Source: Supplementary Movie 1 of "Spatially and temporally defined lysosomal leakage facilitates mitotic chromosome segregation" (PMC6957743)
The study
The authors ask whether lysosomes in cultured human cells and mouse tissues lose membrane integrity during mitosis, and whether this has any bearing on cell division. They detect leaky lysosomes with galectin-3 (LGALS3), a cytosolic protein that binds sugars on the inner side of the lysosomal membrane once that membrane is permeabilised. The mark can persist for hours after the membrane reseals.

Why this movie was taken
To follow marked lysosomes live in a dividing cell. U2OS human osteosarcoma cells expressing mCherry-LGALS3 (red; diffuse in the cytosol, bright spots mark lysosomes that are or have been leaky) were loaded overnight with Alexa Fluor 488-dextran (green; lysosomes). No drug treatment is mentioned. Chromatin is not labelled. Single merged panel, live spinning-disc confocal, recorded once per minute, from metaphase into anaphase (a related figure legend says to cytokinesis). The file has 6 frames; it is unsure whether these are consecutive time points. No clock or scale bar is given.

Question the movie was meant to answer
What happens to LGALS3-positive lysosomes, and where are they, as the cell divides?

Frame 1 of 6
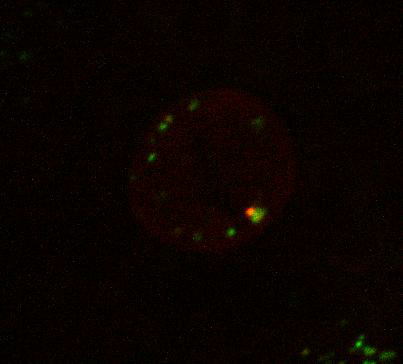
This U2OS cell has rounded up for mitosis, and its chromosomes probably form a metaphase plate: chromatin is unlabelled, but diffuse LGALS3 is excluded from a straight band across the middle, about half the cell's width in length. Most lysosomes in this plane lie near the cortex, outside the region that the plate and, presumably, the spindle occupy. Lysosomes are acidic, hydrolase-filled compartments that receive endocytosed cargo, which is how they took up the dextran overnight. Their membrane normally keeps both the hydrolases and the sugar-coated inner face away from the cytosol. If it is breached, cytosolic LGALS3 can bind those sugars and concentrate there.

Most LGALS3 is still diffuse, and most dextran spots carry little or none, so most of these lysosomes appear intact. One site stands out: an intense LGALS3 spot abuts and partly overlaps a large dextran-filled body or cluster. It lies just inside the cortex and also just beyond one end of the plate, about a tenth of a cell diameter away; an unmarked lysosome lies about as near. In fixed mitotic cells most galectin-positive lysosomes touch chromatin (PMC8414588); this one is close, but contact cannot be judged. The offset from dextran could mean a damaged lysosome beside loaded neighbours, or one damaged part of a larger body; movement between channel exposures could also contribute. Because the mark outlasts resealing, it may have leaked before mitosis and may no longer be leaking.

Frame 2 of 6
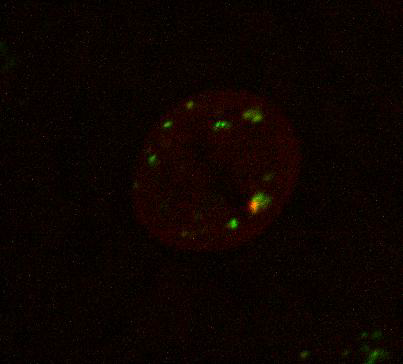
The cell is still in metaphase, and the marked lysosome now lies right against one end of the probable chromosome plate. The LGALS3-excluding band is sharper here and remains single, so the chromosomes have not yet separated. The band has turned slightly and its end now almost meets the LGALS3 spot; no other bright dextran body lies so close to it, apart from the spot's own partner. This fits a lysosome docked at the chromosomes, but the mark also keeps its place beside the cortex, which the plate's end nearly reaches, so neighbourhood could be incidental.

The LGALS3 spot and the large dextran-filled body have shifted slightly along the cell edge and turned, so the spot now sits on a different side of the body. Because they stay together as they turn, they are probably physically linked, either as clustered lysosomes or as parts of one body. That makes a chance offset from movement between exposures less likely, though not excluded.

Other lysosomes are still mobile. A dextran-bright group has appeared somewhat inside the cortex and another body nearby has brightened, most likely by moving into the focal plane, since dextran loading was already finished. The new group carries almost no LGALS3 and the brightened body only a weak signal, so I see no clear new damage. The cell looks slightly oval, with the mark on a long flank; with an undivided plate, this is not yet evidence of anaphase.

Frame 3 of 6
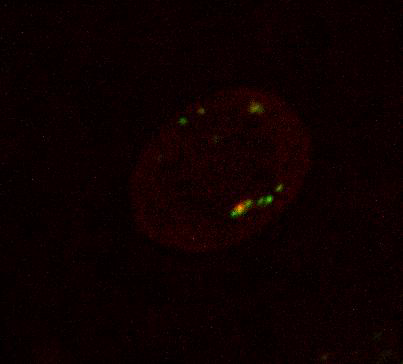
The cell has entered anaphase: the single LGALS3-excluding plate has been replaced by two fainter dark bands, probably the separating sister chromosomes, a little under half a metaphase cell diameter apart. The cell has lengthened along the same axis, as expected when the spindle pushes the two sets apart. The marked lysosome has not followed either set. It stays on the flank about midway between them, at the former plate's edge, where a furrow would be expected; no furrow is visible yet. If it was held to the chromosomes in metaphase, that hold has not carried it toward a pole.

The lysosomes around it have rearranged into a row roughly parallel to the long axis. The LGALS3 spot now has dextran on both sides, with further dextran-filled lysosomes beyond it. This favours a cluster of separate lysosomes over my earlier alternative of one body with a damaged part. The dextran-bright lysosome formerly nearby may have joined one end. Such alignment could reflect transport along microtubules or exclusion by the spindle's edge, but neither is labelled.

Several other lysosomes have faded or vanished, as has dextran in the neighbouring cell, so leakage is unlikely. A focus shift could do this, and dextran background has also dropped to almost nothing across the field, so dim lysosomes may simply fall below what this frame shows. No new strong LGALS3 spot has appeared.

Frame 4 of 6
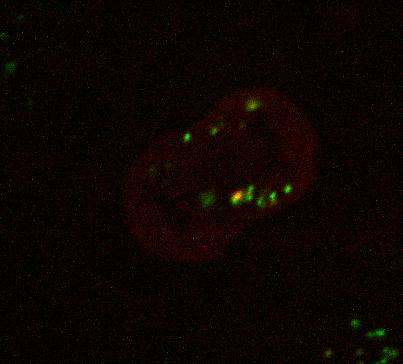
The cell is now in late anaphase and starting to cleave: both flanks have drawn in, and each half contains a dark zone that excludes diffuse LGALS3, probably a chromosome mass. These masses are now about three quarters of a metaphase cell diameter apart, well beyond their earlier separation. The furrow presumably reflects an actomyosin ring, placed by signals from the spindle midzone.

The marked lysosome lies near the division plane, between the two dark zones and inward from the indented flank. It has moved inward about as much as the nearby cortex, so the furrow may be carrying it along, though motor transport is possible. It keeps a dextran-rich side, while its neighbours have spread into distinct bodies, supporting a loose cluster of separate lysosomes. Most carry no clear LGALS3; a faint trace beside one is too weak to call new damage.

Dextran has reappeared in the neighbouring cells, and the dextran background has recovered across the field, so the earlier fading was reversible: a focus shift, a drop in recorded signal, or both. The mark is now left behind in the interzone, well away from either chromosome mass. Any action on the chromosomes would have been easier when it lay beside the plate; position alone cannot show one.

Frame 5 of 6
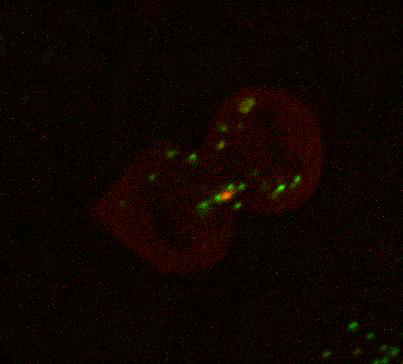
The cell is now in cytokinesis: the furrow has cut deeply in from both flanks, leaving a broad cytoplasmic neck between two rounded halves. The LGALS3-negative dark zones, probably chromosomes, lie well to either side of it. One half has also pushed out a point at its pole, perhaps a cortical bulge or early re-spreading.

The marked lysosome lies in the neck, near the advancing furrow. The nearby cortex moved inward further than the lysosome did, closing the gap between them, which weakens my suggestion that the furrow carries it. It may instead be held or moved along midzone microtubules, as dextran-filled lysosomes now line up with it along the division axis. Other neighbours have separated into one daughter, so the cluster is being partitioned.

The LGALS3 spot overlaps dextran less, with a distinct dextran body beside it, consistent with a damaged lysosome that retained little dextran. No other strong spot has appeared, and its inheriting daughter is undecided.

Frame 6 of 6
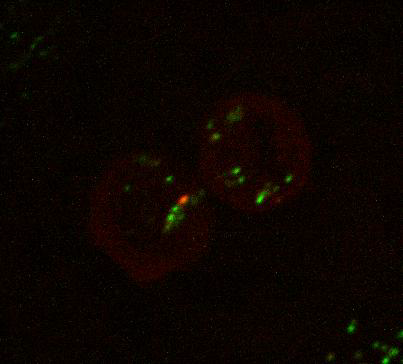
The cell has nearly divided: the furrow has narrowed the neck to a small contact between two rounded daughters, probably an intercellular bridge, though this plane cannot show whether abscission has occurred. The polar point has rounded off while a bulge has appeared elsewhere on the same daughter, which fits transient cortical bulging better than re-spreading.

The marked lysosome has left the neck and now lies inside that daughter, between the bridge and the LGALS3-negative chromosome zone. Dextran-filled lysosomes trail from it deeper into the cell, with faint ones toward the bridge, so microtubule transport is plausible, as is displacement by the closing furrow. Other lysosomes lie in the sister, so the population is shared but the one strong mark is not. Other work reports that leaky lysosomes are sorted to daughters at random (PMC8414588); one cell cannot test that.

The LGALS3 spot still overlaps some dextran, about half as much as when cleavage began. This fits a separate lysosome with less cargo, or one drawing away from loaded neighbours whose blur had added to it. A faint LGALS3 trace in the sister is too weak to call damage. The mark persisted through division without clear new ones; whether this lysosome assisted chromosome separation remains untested here.

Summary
Lysosomes hold hydrolases behind an intact membrane; where that membrane breaks, cytosolic LGALS3 binds the exposed inner sugars and marks the site. Diffuse LGALS3 is excluded from the probable chromosomes, so unlabelled chromatin can be followed as dark zones. In frames 1-2 a single dark plate spanned the rounded cell; most lysosomes lay near the cortex, and one strongly marked lysosome, with a dextran-rich partner, lay near one end of the plate and by frame 2 against it. In frame 3 two dark bands had separated (anaphase), but the mark stayed midway between them, in a row of lysosomes. In frame 4 the flanks drew in and the mark lay inward in the interzone, far from either chromosome mass. In frame 5 it occupied the cleaving neck, lined up with other lysosomes. In frame 6 the daughters were nearly separate and the mark lay in one, near the bridge. Furrow-driven flow or microtubule transport could explain these moves; neither was tested. Both daughters received dextran-filled lysosomes. Times are frame numbers. The dark zones separate more per frame than chromosomes do per minute in the study's control U2OS cell, so the frames are probably several minutes apart rather than consecutive.

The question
Partly answered. One strongly LGALS3-positive lysosome persisted throughout. It lay beside the probable metaphase plate and the cortex (frames 1-2), stayed at the equator as the chromosomes left (frames 3-4), entered the neck (frame 5) and went to one daughter (frame 6). This places it near chromosomes before they separate and away from them afterwards. Contact is not shown: chromatin is inferred, and the plate's end nearly reaches the cortex, where most lysosomes lie. The mark was present from the start, so the movie does not show when the leak occurred or whether it was mitotic. Nothing here tests whether leakage helps chromosomes separate. One cell in one focal plane cannot establish how often this happens.

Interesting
1. The only strong mark abuts the end of the probable metaphase plate in frame 2, then stays at the equator in frame 3. It could have been docked at chromosome ends and released at anaphase, or have lain there because the plate nearly reaches the cortex. Moderate confidence in the proximity, low in docking. Labelled chromatin and telomeres in fast z-stacks, compared with unmarked lysosomes, would tell.

2. The LGALS3 spot overlaps about half as much dextran in frame 6 as in frame 4. The lysosome may have lost cargo, or moved apart from loaded neighbours. I favour separation, with low-to-moderate confidence. Fast z-stacks with a lysosomal membrane marker and a pH-sensitive dye would distinguish them.

3. Lysosomes form a row beside the mark in frame 3, line up through the neck in frame 5, and extend from near the bridge into one daughter in frame 6. This could be transport on midzone microtubules; moderate confidence in the alignment, low in the mechanism. Labelled tubulin, with acute dynein or kinesin inhibition after anaphase onset, would test it.

4. Several dextran bodies carry weak signal in the LGALS3 channel, including one seen through frames 2-5 that lies in the unmarked daughter's half. Brighter dextran bodies carry less, so bleed-through alone does not explain it; older or milder damage or autofluorescence could. Low confidence. Cells lacking the reporter, or expressing sugar-binding-dead LGALS3, would tell.

